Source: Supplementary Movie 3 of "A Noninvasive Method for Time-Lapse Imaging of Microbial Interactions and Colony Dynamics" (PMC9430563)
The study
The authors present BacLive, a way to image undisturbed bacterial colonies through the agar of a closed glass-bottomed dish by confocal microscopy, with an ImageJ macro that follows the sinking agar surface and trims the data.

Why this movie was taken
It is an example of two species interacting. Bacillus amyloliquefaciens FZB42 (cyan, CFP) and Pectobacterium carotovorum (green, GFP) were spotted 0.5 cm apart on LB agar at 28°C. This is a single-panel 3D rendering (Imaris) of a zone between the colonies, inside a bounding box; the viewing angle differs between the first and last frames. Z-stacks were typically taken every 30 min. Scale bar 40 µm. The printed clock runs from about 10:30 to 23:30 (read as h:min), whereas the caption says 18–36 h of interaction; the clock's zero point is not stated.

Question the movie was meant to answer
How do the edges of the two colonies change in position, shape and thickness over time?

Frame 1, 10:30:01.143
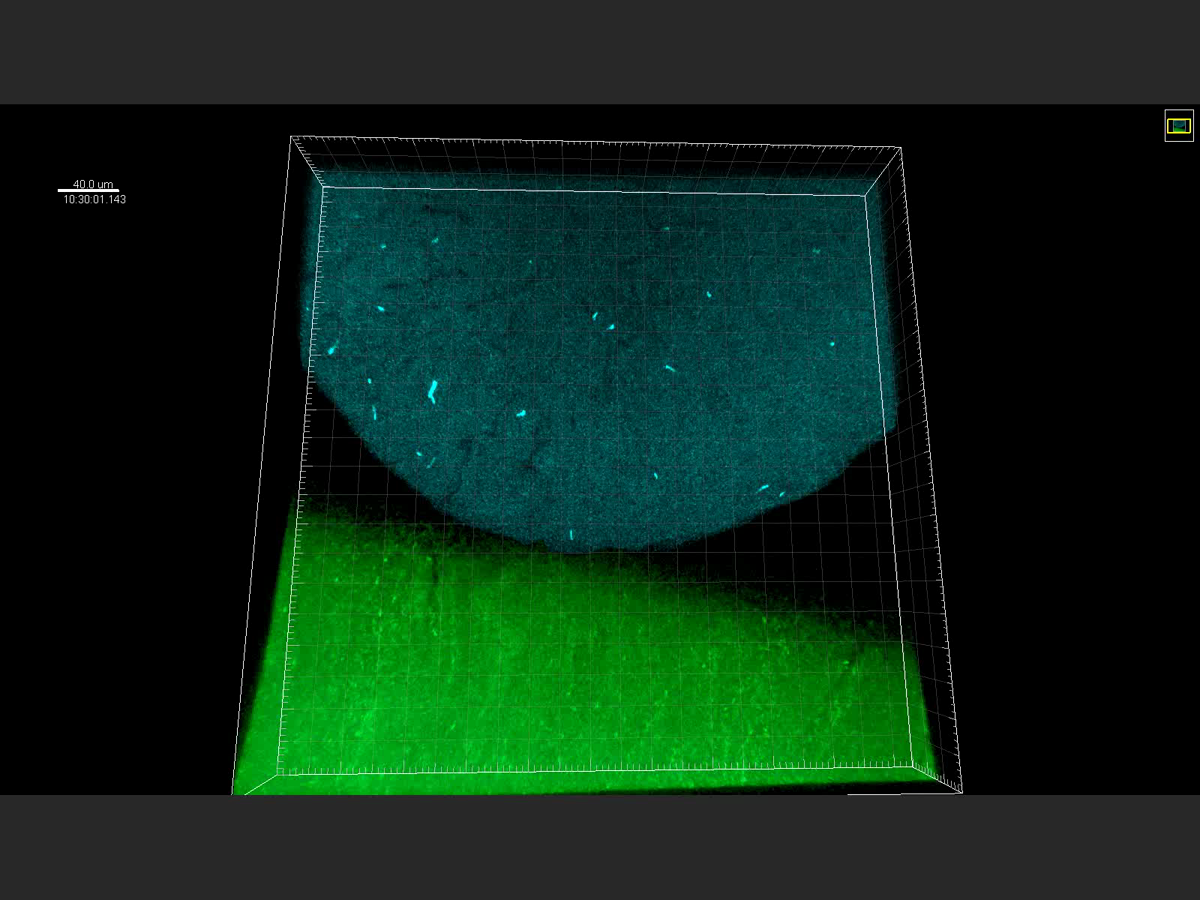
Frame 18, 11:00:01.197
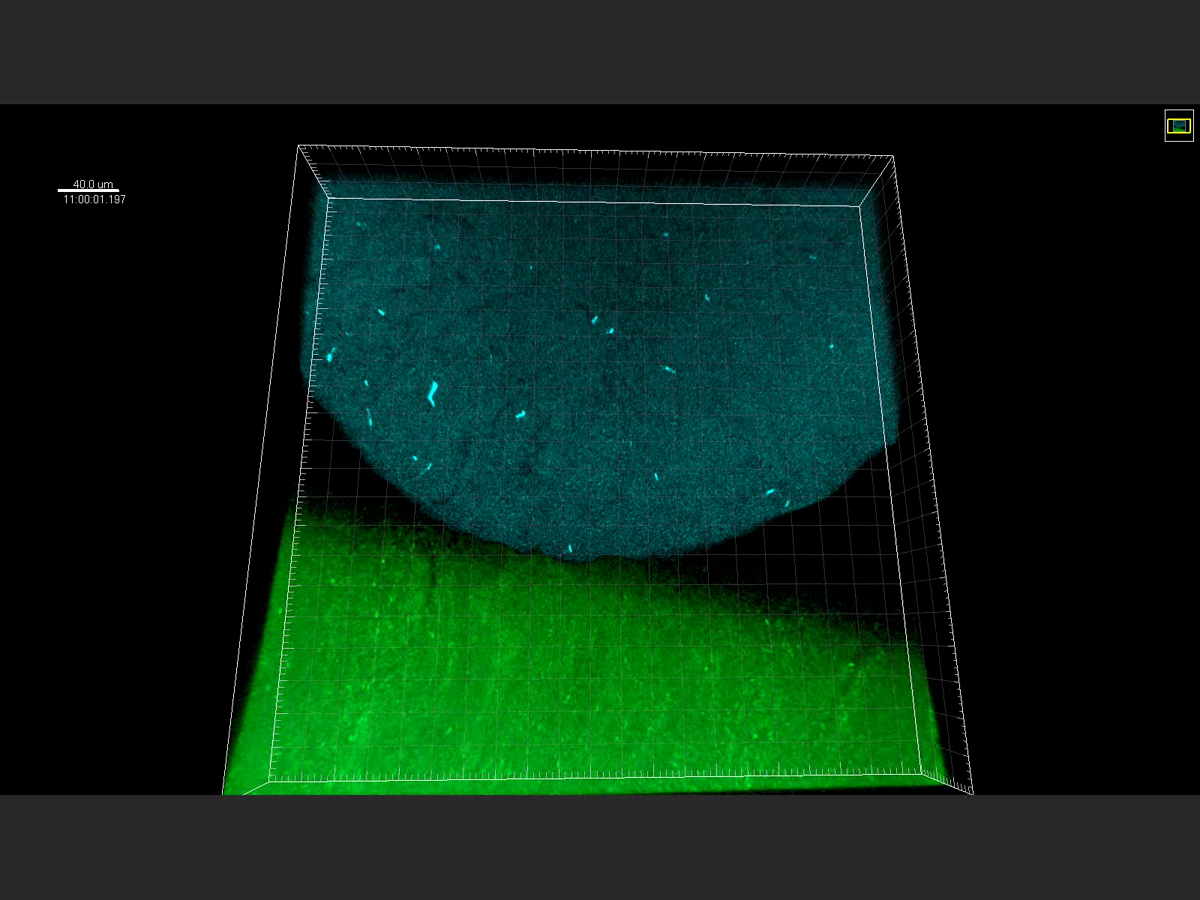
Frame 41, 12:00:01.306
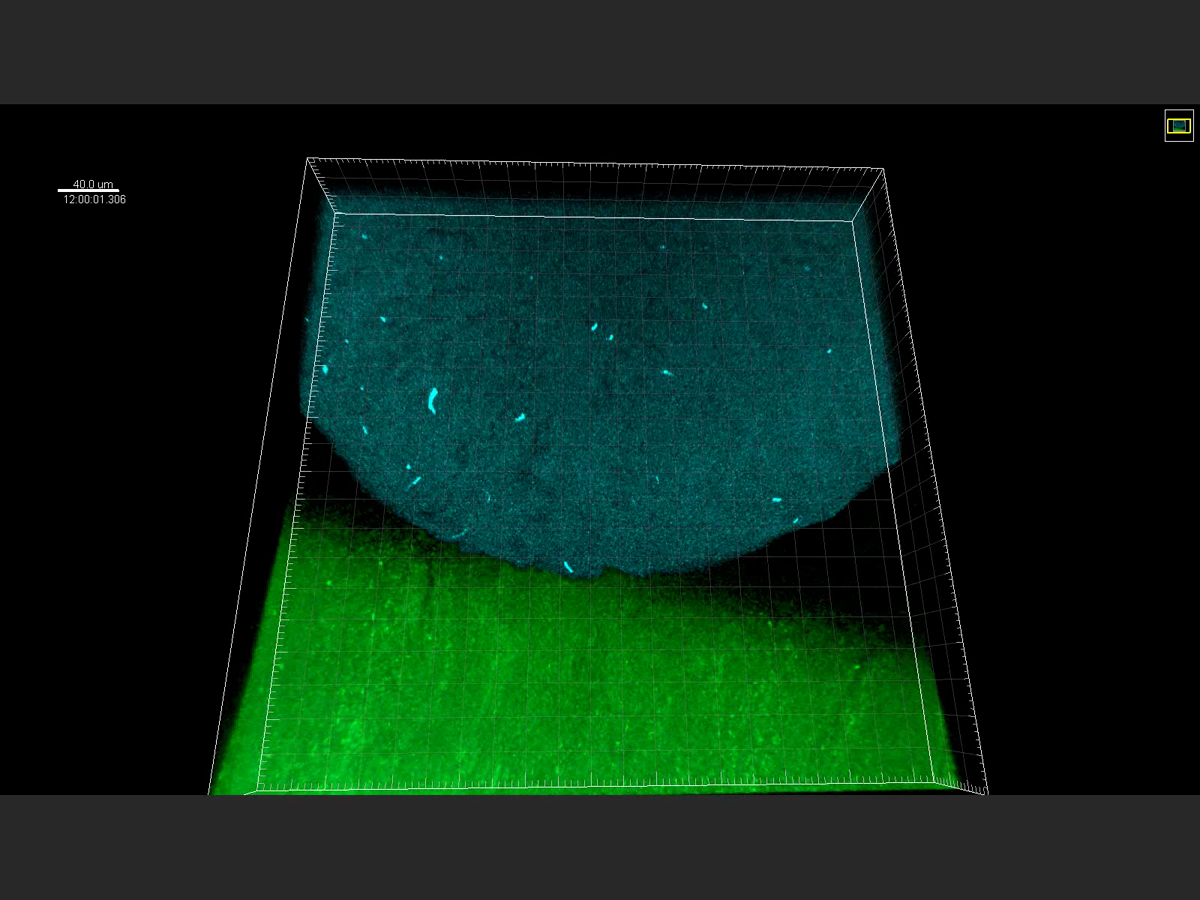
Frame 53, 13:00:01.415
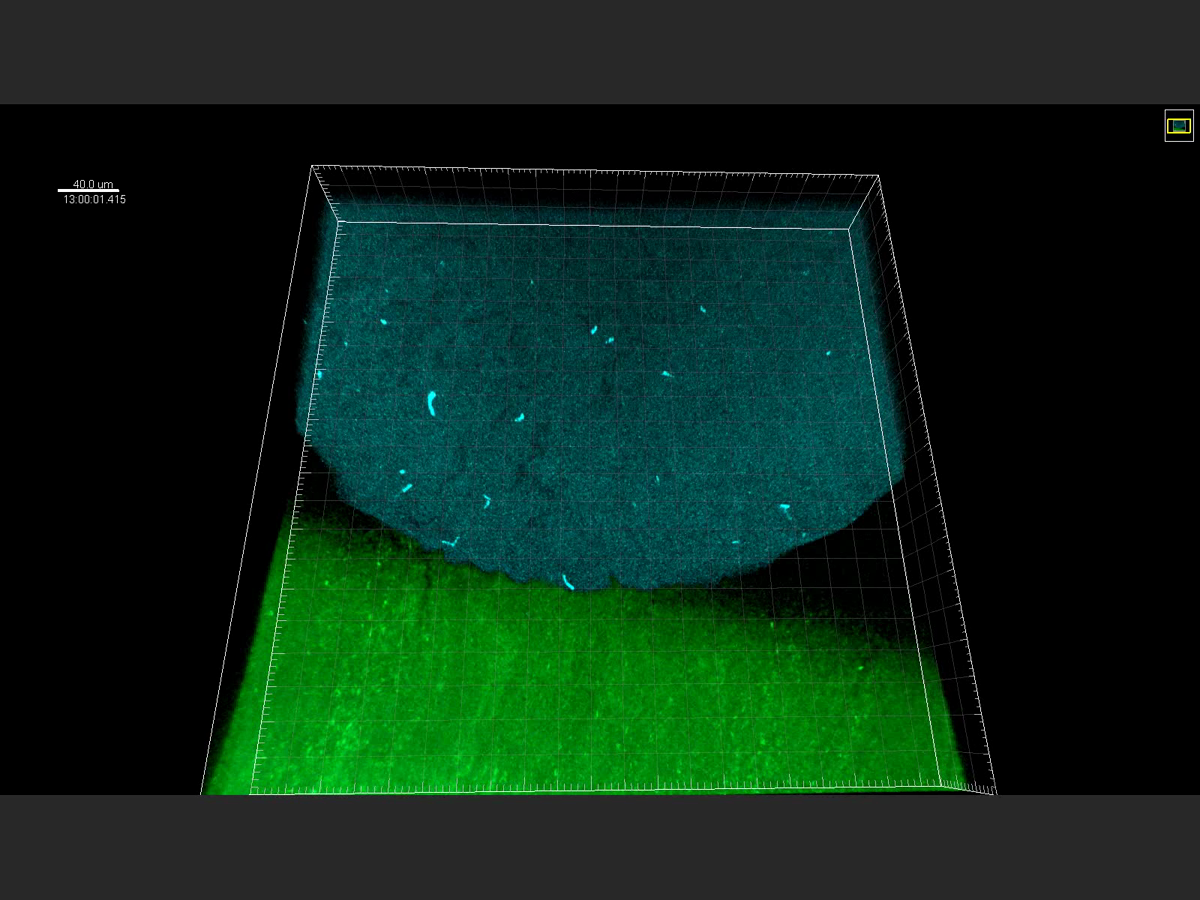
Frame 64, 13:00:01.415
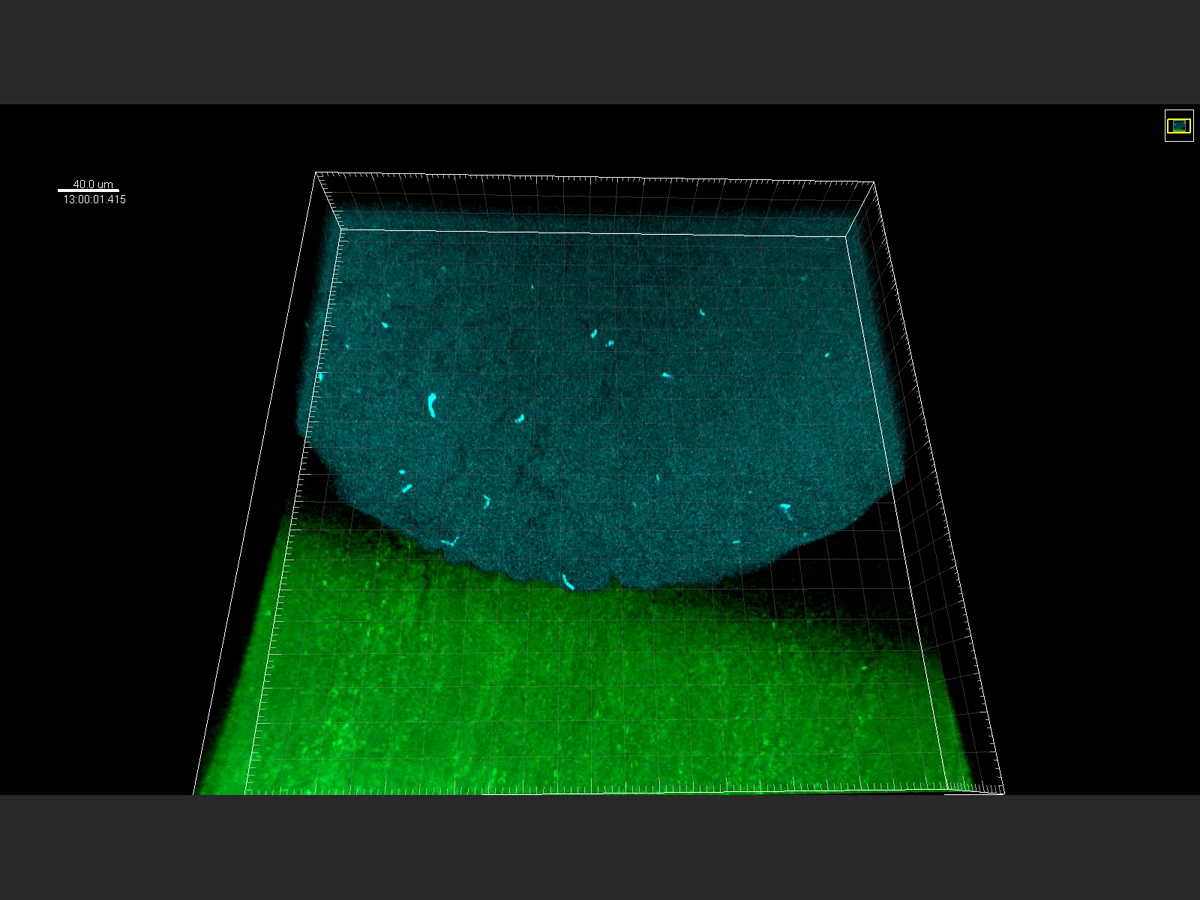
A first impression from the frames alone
Pectobacterium loses height and GFP while its untouched fringe stays in place. The deeper Pectobacterium colony sinks from at least 60 µm to about 25 µm and its GFP dims by roughly 40%, while neighbouring Bacillus stays near 25-30 µm with steady CFP. The untouched fringe does not advance over the same hours, so outward spreading at this edge explains the lost height poorly. Drying, backward or lateral flow, autolysis, starvation, or diffusible Bacillus products acting without an inhibition zone remain possible. Bacillus antibiotics are usually judged by a cleared zone, so deflation of a colony at a distance would be missed in a standard assay. Bleaching could explain the dimming but not the sinking. The first height may be cut off by the volume limit, and agar-surface tracking or dimming against a fixed display threshold could exaggerate the change.

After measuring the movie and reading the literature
Rival colony thins and clears inside fixed outline
In the one filmed field, as a Bacillus colony approaches, the neighbouring Pectobacterium colony loses height and green fluorescence and becomes see-through, while its visible outer border hardly moves; the cause was not tested.

What cannot be settled comes first: this is one field (1 of 1), with no long-term Pectobacterium-alone dish, viability dye or Bacillus mutant. The cause is therefore untested.

The sinking itself is real in these data. In the 3D movie the Pectobacterium colony starts as a wedge reaching the lid of the imaged box, so its first height is a minimum. On the rectified left wall its top falls from at least 63 to 34 µm near the front and from 55 to 29 µm at 50 µm in, by frame 250, while the adjoining Bacillus stays at 27.5-34 µm. Doubling the threshold moves these tops by at most 7.5 µm. The right wall agrees in direction, but its thin edge depends on threshold and its Bacillus rises by about 8 µm. Movie 2 shows the same ramp subsiding, viewed but not measured.

The strongest evidence is transmitted light in Movie 1. Pectobacterium is dark at first and clears almost to the brightness of bare agar, while Bacillus remains opaque. Bleaching cannot make a colony transparent; thinning, lysis or cell loss can, and a flatter surface that refracts less may add to it. In rows not yet reached by Bacillus, frames 1-31, the border moves only about 5 µm, the green front recedes about 51 µm and GFP falls from 199 to 48.

Timing is mixed. The green front recedes from the first frames, before the colonies meet in mid-field. Mid-field transmission, however, stays flat until about contact and only then rises, so clearing before any contact is not firmly shown. CFP in the old Bacillus interior also falls, so some dimming may be common to both colonies.

I accept the observation, and the interpretation in part. Loss or collapse of material within a nearly fixed outline is well supported; diffusible Bacillus antibiotics are plausible but untested. Starvation or autolysis is the main rival.

The paper already states that P. carotovorum retreats and dies while FZB42 advances, and Fig 3E-F show the wedge becoming thin. It does not measure this height, mention the clearing or note the steady border. If its edge was read from GFP, its 5 µm/h retreat may partly describe fading within a standing outline; that is my inference.

Lysis of a colony at a distance is known: Streptomyces linearmycins degrade B. subtilis. B. subtilis also eliminates B. simplex after engulfing it. My searches found no measured deflation of Pectobacterium by FZB42, but cover only open titles and abstracts. I score this a new case of a known kind, mainly useful as a caution that fluorescence-edge retreat and border movement differ.

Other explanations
1) Starvation or autolysis without Bacillus: not testable here. FOR: no single-species control; CFP also falls in old Bacillus interior. AGAINST: only indirect, the plate in Fig 3A is flattened on the Bacillus side. About 27%.
2) Threshold, bleaching or GFP loss only. FOR: saturated start, CFP decline, threshold-sensitive thin edge on the right wall. AGAINST: transmitted light clears independently; left-wall height is robust to threshold. About 7%; may exaggerate the size.
3) Agar tracking or window drift. AGAINST: Bacillus on the same left wall keeps its height; right-wall Bacillus rises rather than sinks. About 3%.
4) Sideways or backward flow, or flattening by surfactant or drying. FOR: thinning alone clears the image, and a flatter surface refracts less light. AGAINST: the border does not advance; flow out of the field is not excluded. About 10-15%, and could act together with death.

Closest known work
Nearest opened: PMC4672918 (passages), Streptomyces Mg1 linearmycins lyse and degrade a pre-formed B. subtilis colony at a distance. Same kind of event; there Bacillus is the victim and the molecule is proven. Left as new here: measured height loss and optical clearing of Pectobacterium beside FZB42 with a nearly fixed border, cause unproven.
PMC9430563 (source, opened): same movie; reports death and retreat, shows thinning in Fig 3E-F; not the fixed border or clearing.
PMC5515258 (opened, passages): B. subtilis eliminates B. simplex with surfactin and cannibalism toxins after contact and engulfment.
PMC8333196 (opened, passages): same laboratory, FZB42 against Pseudomonas chlororaphis with propidium iodide; bacillaene called bacteriostatic.
PMC12911350 (opened, passages): B. pumilus against Vibrio, lysis zone, amicoumacin B.
PMC4534799 and PMC6616379 (abstracts only): difficidin and bacilysin damage Xanthomonas; a B. amyloliquefaciens strain controls P. carotovorum rot.

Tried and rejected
Automatic camera tracking of the box locked onto grid lines and was rejected; hand-read corners with line snapping were used. Left wall of frame 300 and right walls of 203/300 are mis-registered and not used for main numbers. The first ridge tracker in Movie 1 picked up the Bacillus halo; replaced by a local edge search, itself unreliable after frame 31. Whole-image GFP means are confounded by tilt. Bleaching only and z-drift only were tested against transmitted light and Bacillus height and rejected.

